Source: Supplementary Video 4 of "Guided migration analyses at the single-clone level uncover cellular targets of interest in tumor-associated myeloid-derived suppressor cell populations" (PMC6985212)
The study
The authors film myeloid-derived suppressor cells (MDSCs), immune cells that suppress anti-tumour immunity, on microtextured surfaces and track single cells. They use the mouse MDSC line MSC-2, sorted by flow cytometry into granulocytic (CD11b+ Ly6C-lo Ly6G+), monocytic (CD11b+ Ly6C-hi Ly6G-) and CD11b+ Ly6C+ Ly6G+ subpopulations.

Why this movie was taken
It is one of three movies (Videos 3-5) of sorted subpopulations on textured PDMS. By the order in the text this is probably the monocytic one, but neither caption nor frames say so. Single panel, greyscale transmitted light, no fluorescent marker. The fine parallel diagonal lines are the substrate: ridges and grooves about 2 µm wide, 2 µm tall, 2 µm apart. The methods state imaging every 10 min for over 16 h; the movie has 50 frames, so its actual interval and length are uncertain. No clock or scale bar is visible in the frames supplied.

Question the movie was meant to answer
How do the cells of this sorted subpopulation look and move on the textured surface over time, and how much do individual cells differ?

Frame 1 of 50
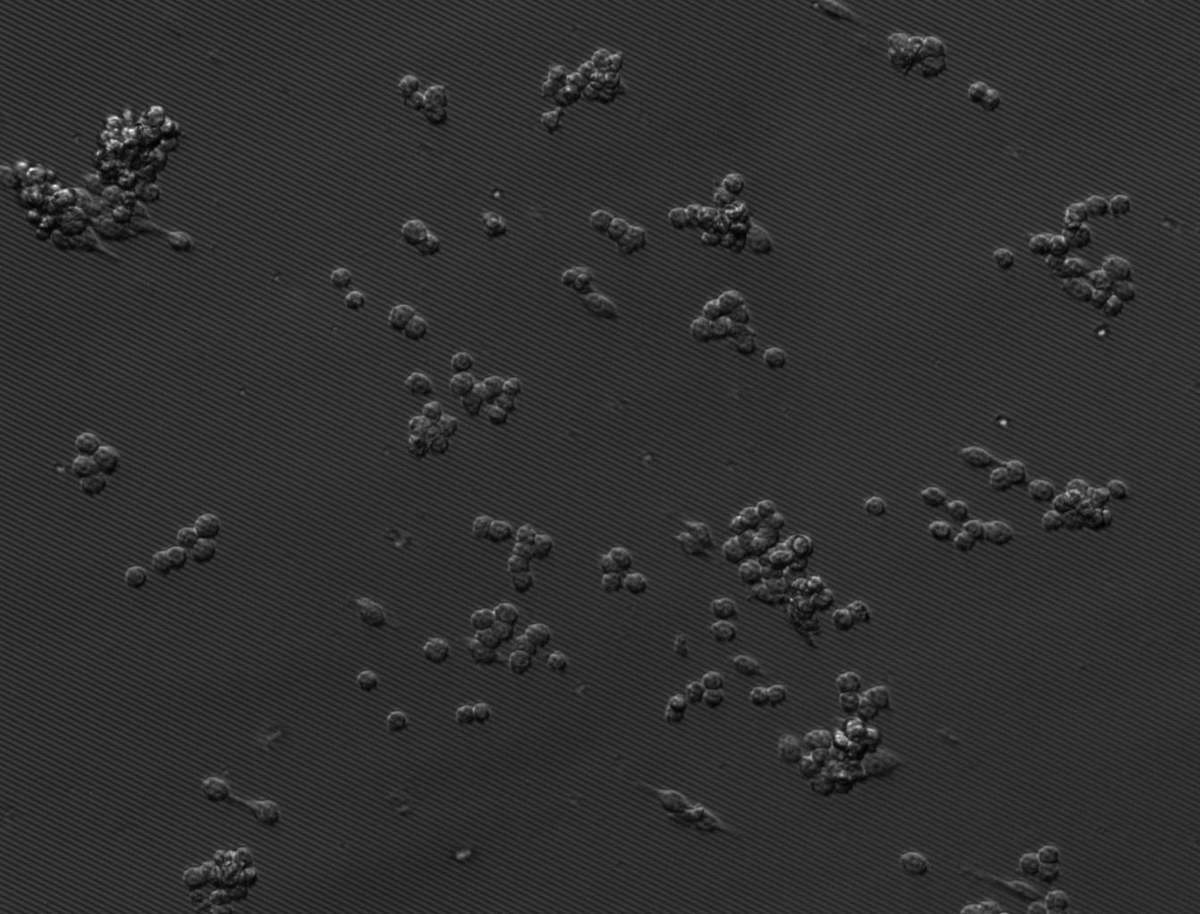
These are myeloid-derived suppressor cells, immature myeloid cells that restrain T-cell attack on tumours and must crawl through tissue to do so. In migrating leukocytes generally, actin polymerisation pushes the front forward, myosin II contracts the rear, and adhesion to the substrate can stay weak. The 2 µm ridges and grooves are narrower than a cell, so each cell body spans several of them; they offer a simplified version of the aligned fibres found in tissue. In other cell types such ridges bias actin and adhesions along their length, which is called contact guidance. The experiment asks how strongly this sorted subpopulation responds, and how uniformly.

At the start, most cells are round and barely spread, sitting singly, in pairs or short chains, or in grape-like clusters, the largest piled several cells deep. They may have settled recently, or this line may simply adhere weakly and stick to itself; pairs could also be recent daughters. A minority has already polarised: spindle-shaped cells with tapered ends lie roughly along the ridges, and a few cells on cluster margins extend thin processes in that direction. So the cells already differ in shape, but one frame cannot show which are moving.

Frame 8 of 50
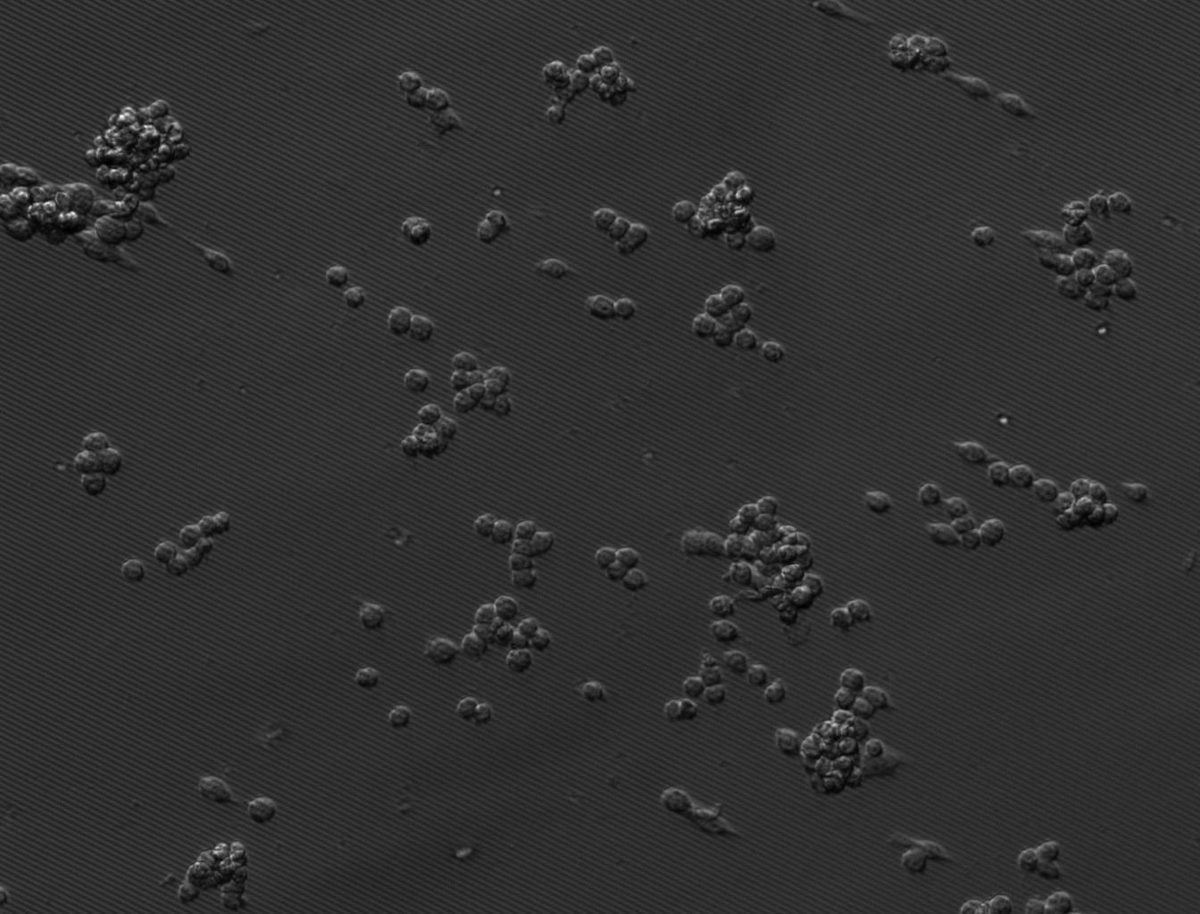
A few cells are now switching to directed crawling along the ridges, while most stay round and nearly in place, so motility differs as much as shape. At the edge of the largest cluster, a spindle cell advances about two cell diameters along the ridges while its thin trailing process stays attached and stretches. Probably its front pulls forward faster than the rear releases. A small round cell leaves a lower central cluster and covers about two diameters in the same direction while staying nearly round, so clustered cells can become migratory without first drawing out fully. A round pair beside the upper-right cluster instead elongates along the ridges and partly separates.

Shape at one moment does not mark a fixed cell type: a lone spindle and one cell of the thread-linked pair at lower left round up with little net travel, either by losing polarity or in preparation for division. Between these extremes, the big clusters keep rearranging internally, and some become more compact, which suggests that cell-cell adhesion or contraction competes with escape along the ridges. Small groups, such as a quartet of round cells, barely change.

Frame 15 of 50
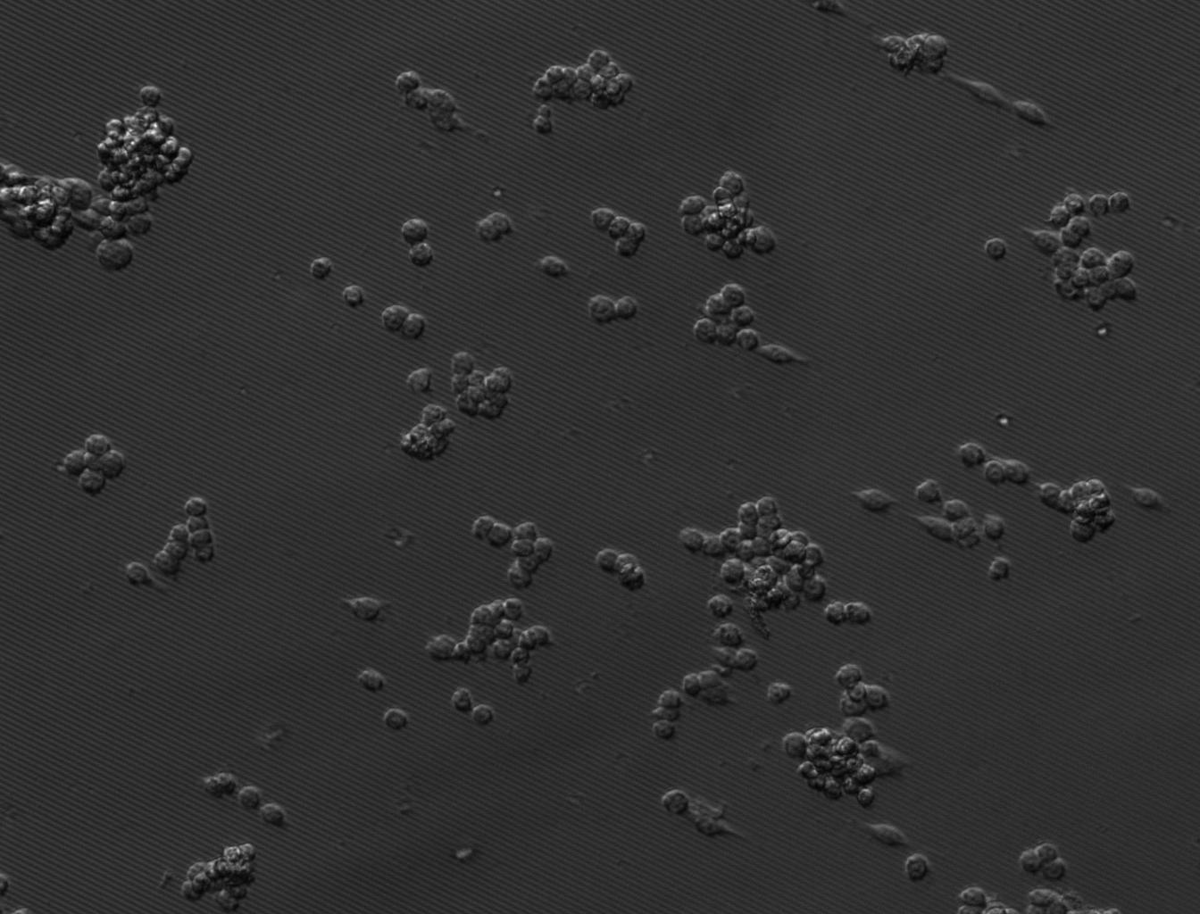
The leading cell at the largest cluster fails to escape: its body is drawn back along its own tether, and it rounds up among its neighbours, so the front, not the rear, let go. Probably the cell's own myosin contraction overcame a weak front grip while the rear stayed held by the cluster. A spread cell on the same margin also rounds up, into a large smooth sphere, which could be withdrawal or preparation for division.

The small round cell that left the lower central cluster keeps going, about three more diameters along the ridges, until it joins a pair. It tapers only briefly, so guided travel does not require a lasting spindle shape. Elsewhere a round cell at the edge of a central cluster and a lone round cell become spindles along the ridges, yet barely travel; alignment therefore does not guarantee migration.

Division is now visible too. In the thread-linked pair at lower left, the rounded cell is replaced by two smaller ones within one frame; its partner then rounds and becomes two about five frames later. For these cells mitosis explains the rounding better than lost polarity. Not every separation adds a cell: a stacked pair left of the upper central clusters simply comes apart again.

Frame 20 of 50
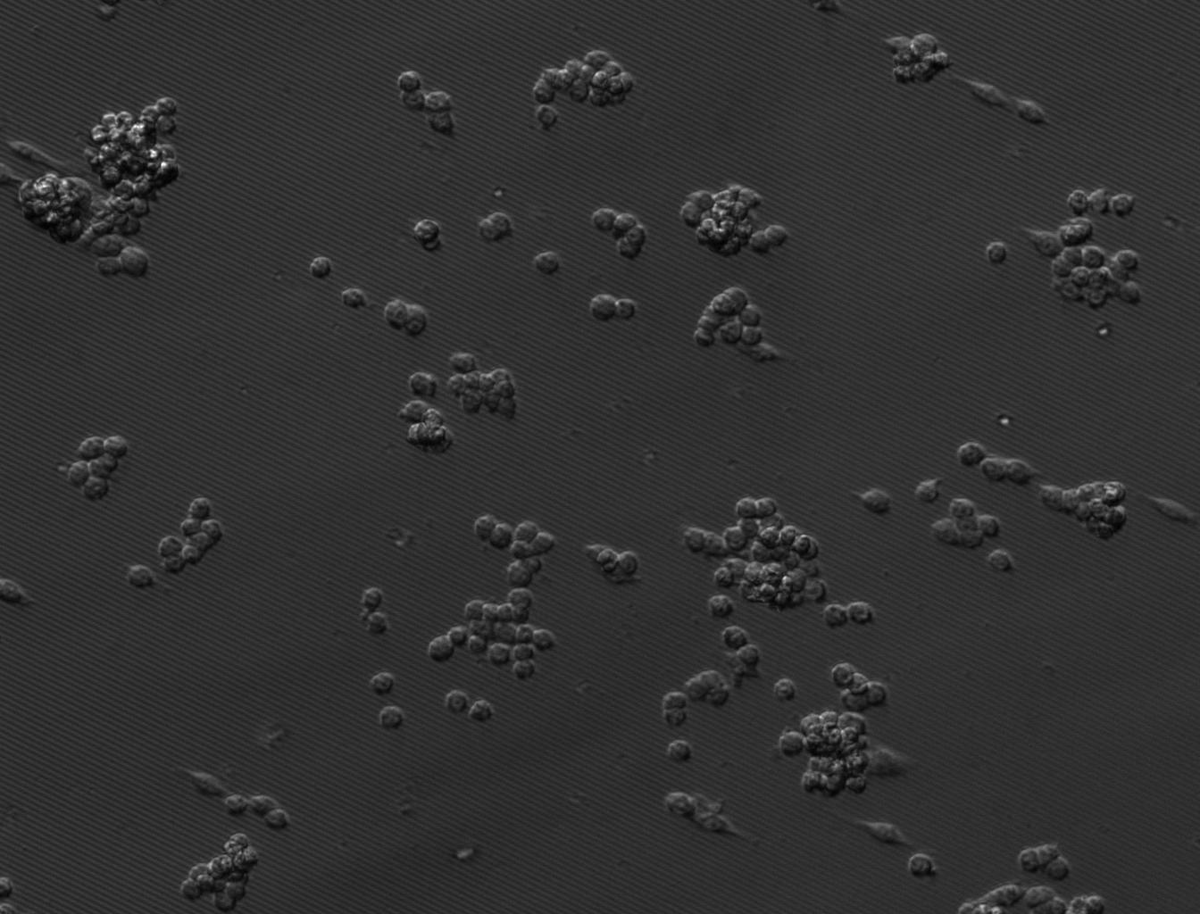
Division now competes with crawling for control of cell shape. The large sphere at the largest cluster's margin becomes two cells, and an isolated spindle left of the lower central clusters pulls in its tips, rounds up, and is replaced by two similar round cells. Each stays round for about two frames before splitting, the order expected of mitotic rounding and division. A large round cell beside an upper central cluster also becomes two. Extra cells are not always new, though: in the quiet quartet at far left, a small fifth cell that had lain partly hidden among the others becomes exposed.

Cell-cell adhesion still holds many cells back. The spindle at the edge of a central cluster is drawn toward its neighbours and rounds, then tapers again almost in place; another contracts into a small group, while a vertical pair gains a third cell and then collapses into a stack. One upper central cluster draws in its protruding cells, and two lower ones become linked by a chain.

Escape along the ridges persists in a few cells: the spindle beyond the right-hand cluster advances about one cell length, and the end cell of the lower-left group elongates. The two-spindle chain at upper right stays aligned yet hardly moves.

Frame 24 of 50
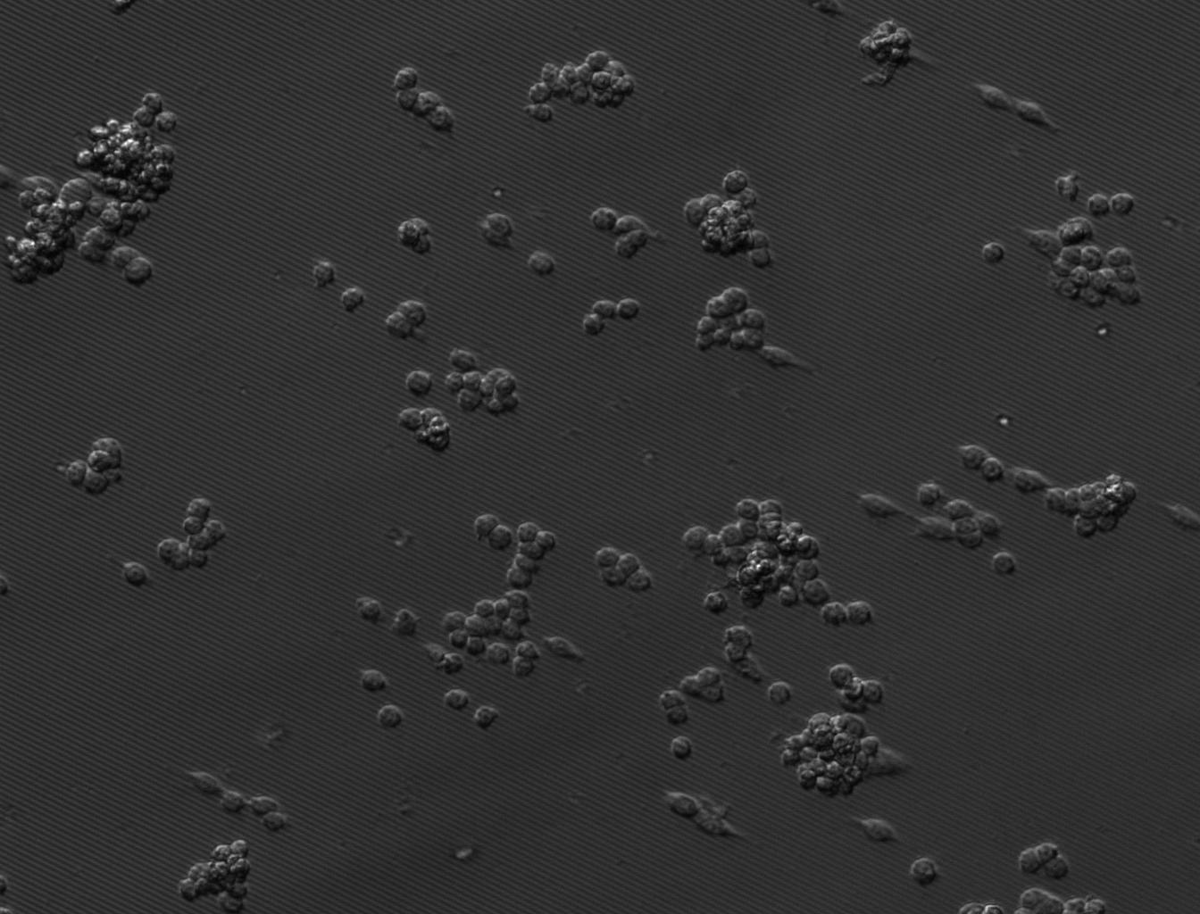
Escape along the ridges gains ground, and it can resume after failing. The central-cluster spindle that had been drawn back keeps its outward taper and carries its body about half a diameter farther from its neighbours. Another cell emerges from the lower central cluster as a spindle, while nearby a vertical pair comes together, then separates along the ridges. At right, a lone cell and a member of a small group elongate toward each other. Probably weak adhesion makes each attempt a fresh contest between substrate grip and neighbour attachment.

Clusters can also move as units. The upper-right cluster compacts and shifts away from the two-spindle chain, which stays almost in place, so their connection appears broken. In the largest cluster, the compact lower lobe slides outward and loosens while adjacent spindles disappear into its margin or pass out of view.

One large cell in a central pair is replaced by two smaller ones within a single frame, probably division, and a large round cell at the edge of the lower central cluster does the same. Elsewhere, a tapered cell in a small group rounds up without dividing.

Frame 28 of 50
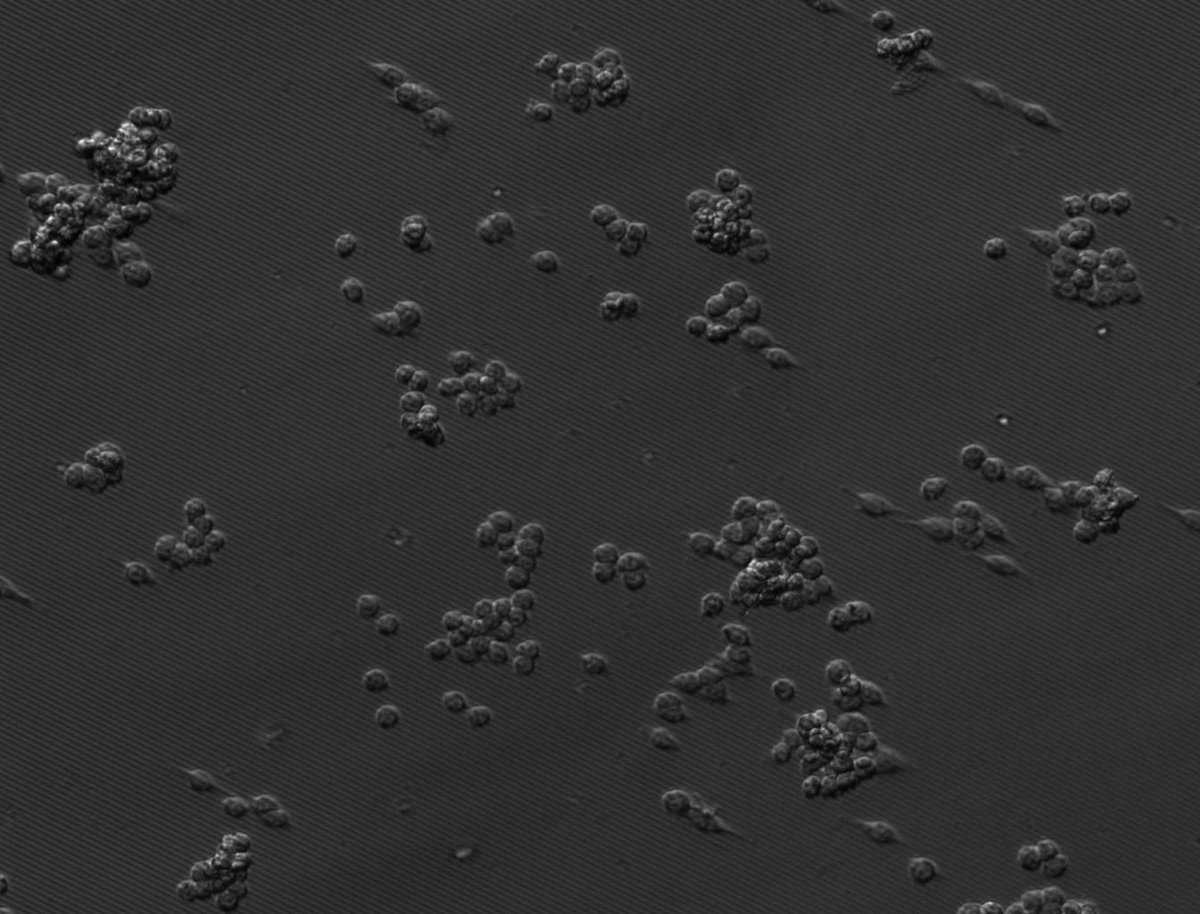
Crawling shows itself here as short bouts rather than a lasting state. The spindle leaving the lower central cluster finally detaches, travels about one cell length along the ridges and then rounds up alone. Probably the front stops once neighbours no longer hold the rear taut, though preparation for division is also possible. Behind the spindle at the other central cluster, a second cell emerges in line, while at right a lone round cell and at upper left the end cell of a chain elongate along the ridges.

Guidance is not absolute. In a loose pair left of centre, one cell extends a short process across the ridges and moves about one and a half diameters that way.

Adhesion still draws cells together: a small trio and a pair beside the large central cluster compact. The upper-right cluster shifts back toward the two-spindle chain, so their separation was temporary. Nearer the centre, one large round cell is abruptly replaced by two smaller ones, probably by division.

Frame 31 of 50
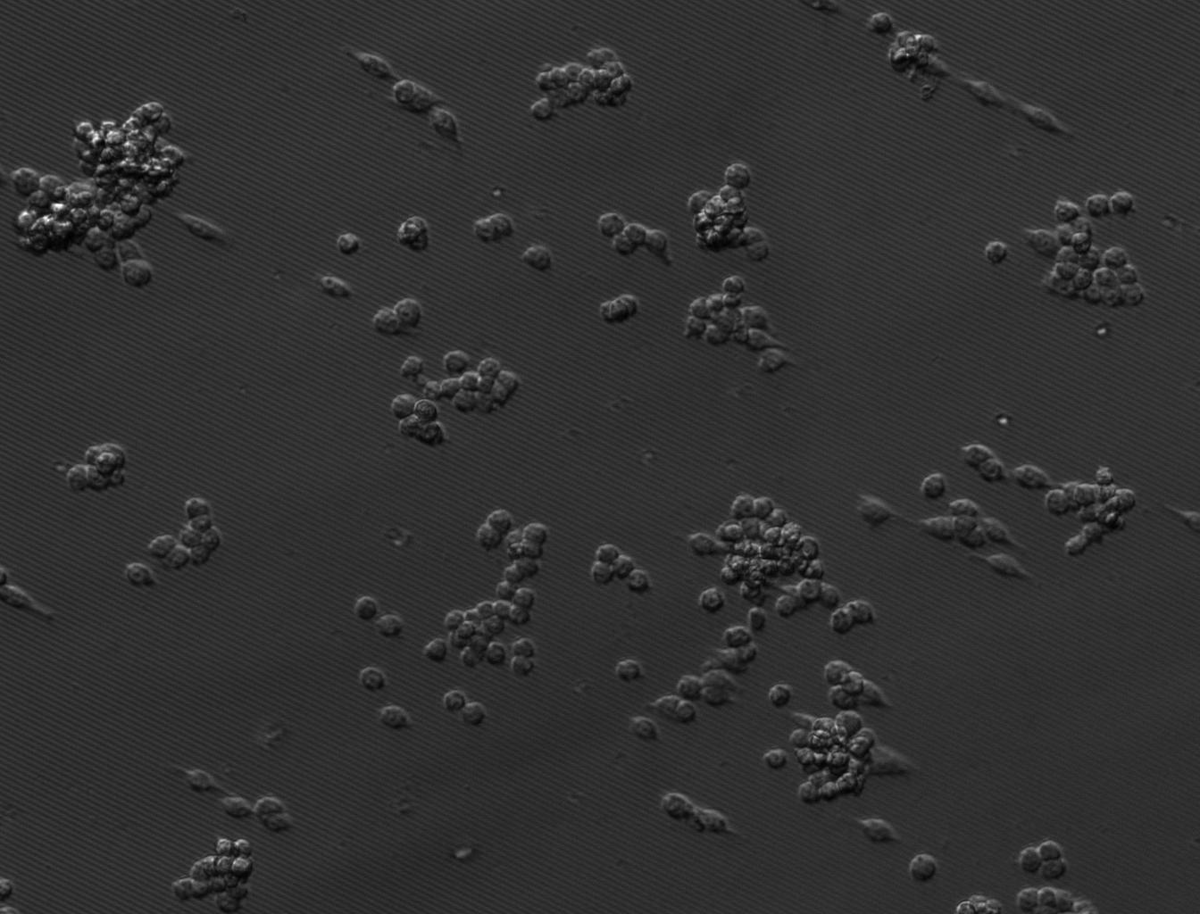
The ridges set an axis but not a direction for these cells. Below the central clusters, one lone, nearly round cell steadily covers more than a cell diameter one way along the ridges while a neighbour slips a shorter distance the opposite way. In the upper-left group, the two end cells draw apart in opposite directions. That fits contact guidance by symmetrical ridges without a shared attractant, and shows again that travel does not require a fully drawn-out spindle.

At the largest cluster, where an earlier escape failed, a thin process emerges first, followed by a spindle whose body clears the margin. Its rear is not free: a thin process still runs back to the cluster, so a recoil remains possible. A solitary round cell sends a short process partly across the ridges, then realigns as a spindle and moves less than a diameter, so polarity probably begins with exploration that the ridges correct.

The large central cluster spreads at its lower margin, but the in-line spindle at the cluster above shortens and stalls. Loosening and retention therefore continue side by side.

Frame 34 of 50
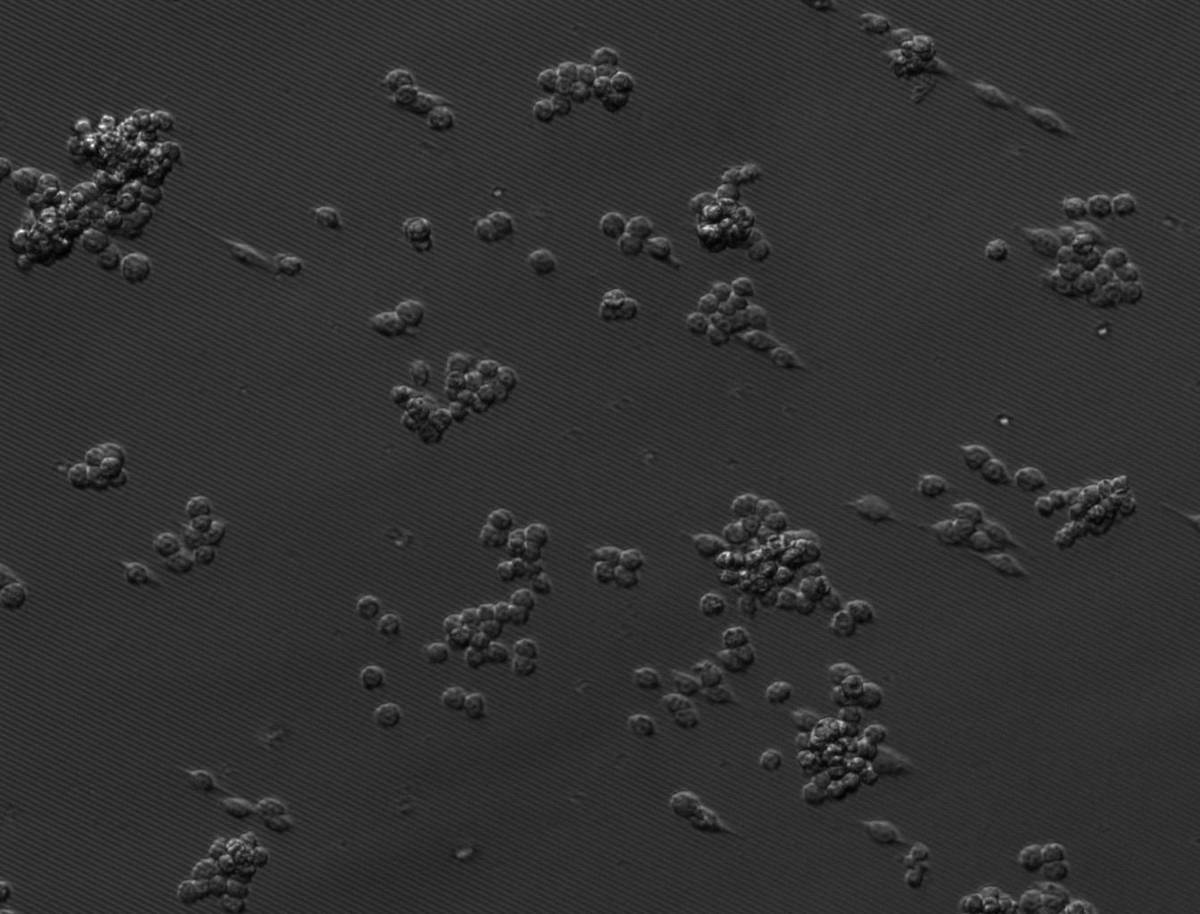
The largest cluster's escaping spindle advances about two cell diameters along the ridges while its trailing process stretches into a thin line back to the margin. Probably traction at its front now exceeds the pull of that tether. A lone spindle ahead extends a process toward it, rounds its body and travels about two diameters the opposite way until the two meet. That fits process-led pulling along a shared ridge axis, though chance encounter is as plausible as attraction.

Guidance remains incomplete: a neighbouring round cell drifts more than a diameter obliquely across the ridges, only later developing a point. In the upper-left group, the end cells that had drawn apart retract and round one after the other, again suggesting elastic or contractile recoil.

Beyond the lower right cluster, near the edge of the field, a large solitary round cell is replaced by two smaller ones, probably by division. The spindle that had detached from the lower central cluster and rounded up does not divide; it tapers again, so its stop was a pause in crawling rather than mitosis.

